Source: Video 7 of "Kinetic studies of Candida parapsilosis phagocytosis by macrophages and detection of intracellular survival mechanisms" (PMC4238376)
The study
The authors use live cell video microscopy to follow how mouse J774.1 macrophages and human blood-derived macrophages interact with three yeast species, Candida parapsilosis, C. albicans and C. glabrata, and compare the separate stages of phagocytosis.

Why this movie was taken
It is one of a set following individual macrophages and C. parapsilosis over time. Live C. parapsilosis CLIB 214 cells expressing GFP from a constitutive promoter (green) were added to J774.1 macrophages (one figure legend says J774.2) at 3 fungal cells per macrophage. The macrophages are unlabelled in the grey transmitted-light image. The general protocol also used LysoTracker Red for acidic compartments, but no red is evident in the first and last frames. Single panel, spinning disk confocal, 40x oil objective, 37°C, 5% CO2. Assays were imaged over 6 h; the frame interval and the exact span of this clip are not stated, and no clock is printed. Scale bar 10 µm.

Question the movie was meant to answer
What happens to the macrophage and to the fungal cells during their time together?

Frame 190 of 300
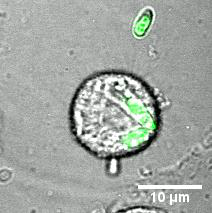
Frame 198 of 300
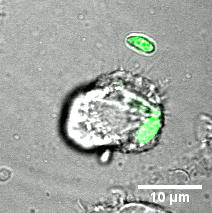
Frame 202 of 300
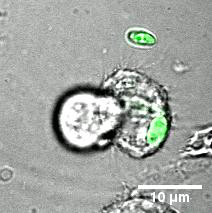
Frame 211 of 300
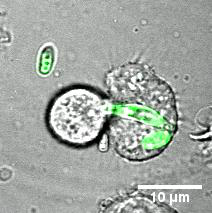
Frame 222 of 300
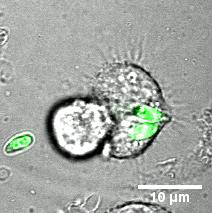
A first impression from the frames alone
The swallowed fungus swings from lying along the cortex to lying along the division axis before and during furrowing, which puts its tip in the bridge. Seen: the long fungus lies roughly parallel to the near cortex at frames 163-171, across the future division axis. It points obliquely inward by 180-190, is nearer the axis at 198, and is within roughly 15-20 degrees of it by 202-211, with its inner tip at the neck. Much of the turn happens while the cell is still round, before any furrow is visible. Established: in animal cells the furrow forms across the spindle midzone, so a rod parallel to the spindle must cross the furrow plane, while a rod perpendicular to it could stay on one side. Inference: either spindle or astral forces and cytoplasmic flow turn the rod, or the rod biases the spindle to lie parallel to it. Either would make obstruction of cytokinesis a predictable result of alignment and not simply of carrying a long fungus. The existing notes treat the tip's arrival in the neck as a passive outcome. Tilt distorts the projected angles.

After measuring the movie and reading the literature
Swallowed fungus turns with dividing macrophage's contents
In one macrophage rounded up for division, the swallowed fungus swings about 40 degrees together with the nearby cell contents and ends roughly along the division axis; in the only other dividing cell found, contents also turn but the fungus moves away from that axis.

The claim that matters most, that the fungus aligns with the spindle, cannot be tested here: the spindle is unlabelled and there is no depth information. What can be tested is how the fungus turns.

A macrophage that has swallowed a long Candida parapsilosis cell rounds up, starts to divide and fails. In this one cell the swing is real. Fitting the fungus and its bud as a V puts the rod about 80 degrees from the eventual division axis at frames 163-170, 45 at 190, 37 at 193 and 22 at 206-214 (axis). Most of it precedes the first bulge at about 195. It is not a steady approach: at rounding the rod was about 55 degrees off, swung away, then returned. Its inner half left the focal section meanwhile, so these are projected angles.

From 170 to 193 rod, bud and junction go round the cell centre together at 2.0 degrees per frame, with a constant rod-bud angle. Cytoplasm in a sector without fungus, nearly still earlier, now turns the same way at about 1-2 degrees per frame, and the same test recovered a synthetic rotation. A particle and a bleb on the rim stay put. The simplest reading is that contents turn inside a stationary outline and carry the fungus. Against it, texture correlations are low, and at 156-169 the V changes shape and moves opposite to the cytoplasm. If the unseen spindle turns too, the rod's angle to it may never have changed.

Video 8, the paper's other aborted mitosis, is the only other division found in five movies. Contents turn there too: one dark vacuole travels roughly 100 degrees, with some backtracking. But the fungal chain, read by eye, moves away from the coming division axis, to some 50 degrees off it just before furrowing. So turning repeats in one of one, alignment in none of one, and both cells failed to divide. Alignment is not shown to matter for failure.

The paper describes the failed division but not, in the text read, orientation; Figure 9F skips the round stage. The nearest paper opened, PMC3430961, reports failed macrophage division with Candida albicans hyphae spanning both daughters, and long inert fibres do the same (PMC4910772). Seven searches found no report of such turning of swallowed cargo, though several papers were seen only as abstracts.

Verdict: observation confirmed with corrections; turning with the contents supported in one cell, its cause unknown; specific rod-spindle alignment and prediction of failure unsupported.

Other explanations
1. Spindle or astral forces align the rod with the spindle (first reader). For: final angle about 22 degrees, mostly reached before furrowing. Against: earlier swing away; rod-free cytoplasm also turns; in Video 8 the rod went from roughly 20 to roughly 50 degrees off its axis (by eye). In the plane a random line lies within 22 degrees of an axis one time in four. About 15%.
2. The rod biases the spindle to lie along it. For: same final picture. Against: Video 8 divides oblique to its rod; spindle unseen. About 10%.
3. Tilt or focus artefact dominating the angles. The rod does leave the section, but junction, bud and cytoplasm also move. About 8%.
4. Hinging of rod on bud, or pivoting at the cortex. Not for 170-193 (constant rod-bud angle, junction travels as far as the rod turns); V shape does change before 170 and after 200. About 7%.
The claim that alignment predicts failed division: both cells failed (2 of 2), one with the rod near the axis and one oblique, so there is no support for it.

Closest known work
Nearest, opened: PMC3430961. J774.1 macrophages with C. albicans hyphae fail 35.9% of 147 mitoses; hyphae span both daughters in every failure; mechanical block proposed. Same outcome. Left as new: the turning of cargo and contents before the furrow, in one cell.
PMC4910772 (opened): about 20 µm carbon nanotubes bridge the daughters and block cytokinesis, about 5 µm ones go to one daughter; cites the same for crocidolite. Same length logic; no pre-furrow turning in the passages read.
PMC4891019 (opened in part): chrysotile in the intercellular bridge, cytokinesis regression; no fibre alignment in the passages read.
PMC11194556 (abstract only): the cytokinetic ring rotates whole early embryos; here most turning precedes the furrow.
PMC2535564 (abstract only): distribution of Cryptococcus and beads after division.
PMC11076292 (abstract only): metaphase actin wave mixes mitochondria; possible mechanism, untested here.

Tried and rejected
First V fit and first cytoplasm-tracking script gave no output and were replaced. Cell centres before frame 133 are unusable (mask merged with a neighbour). The first rod-free cytoplasm test was ambiguous and was redone with 1 degree steps, frame bootstrap and synthetic rotation. No duplicate frames. Video 8's fungus is unlabelled and its angle was read by eye; its vacuole track is automatic, with jumps of 10-20 degrees. No rim or texture control was run on Video 8. The idea that the V hinges at the cortex was rejected for 170-193.

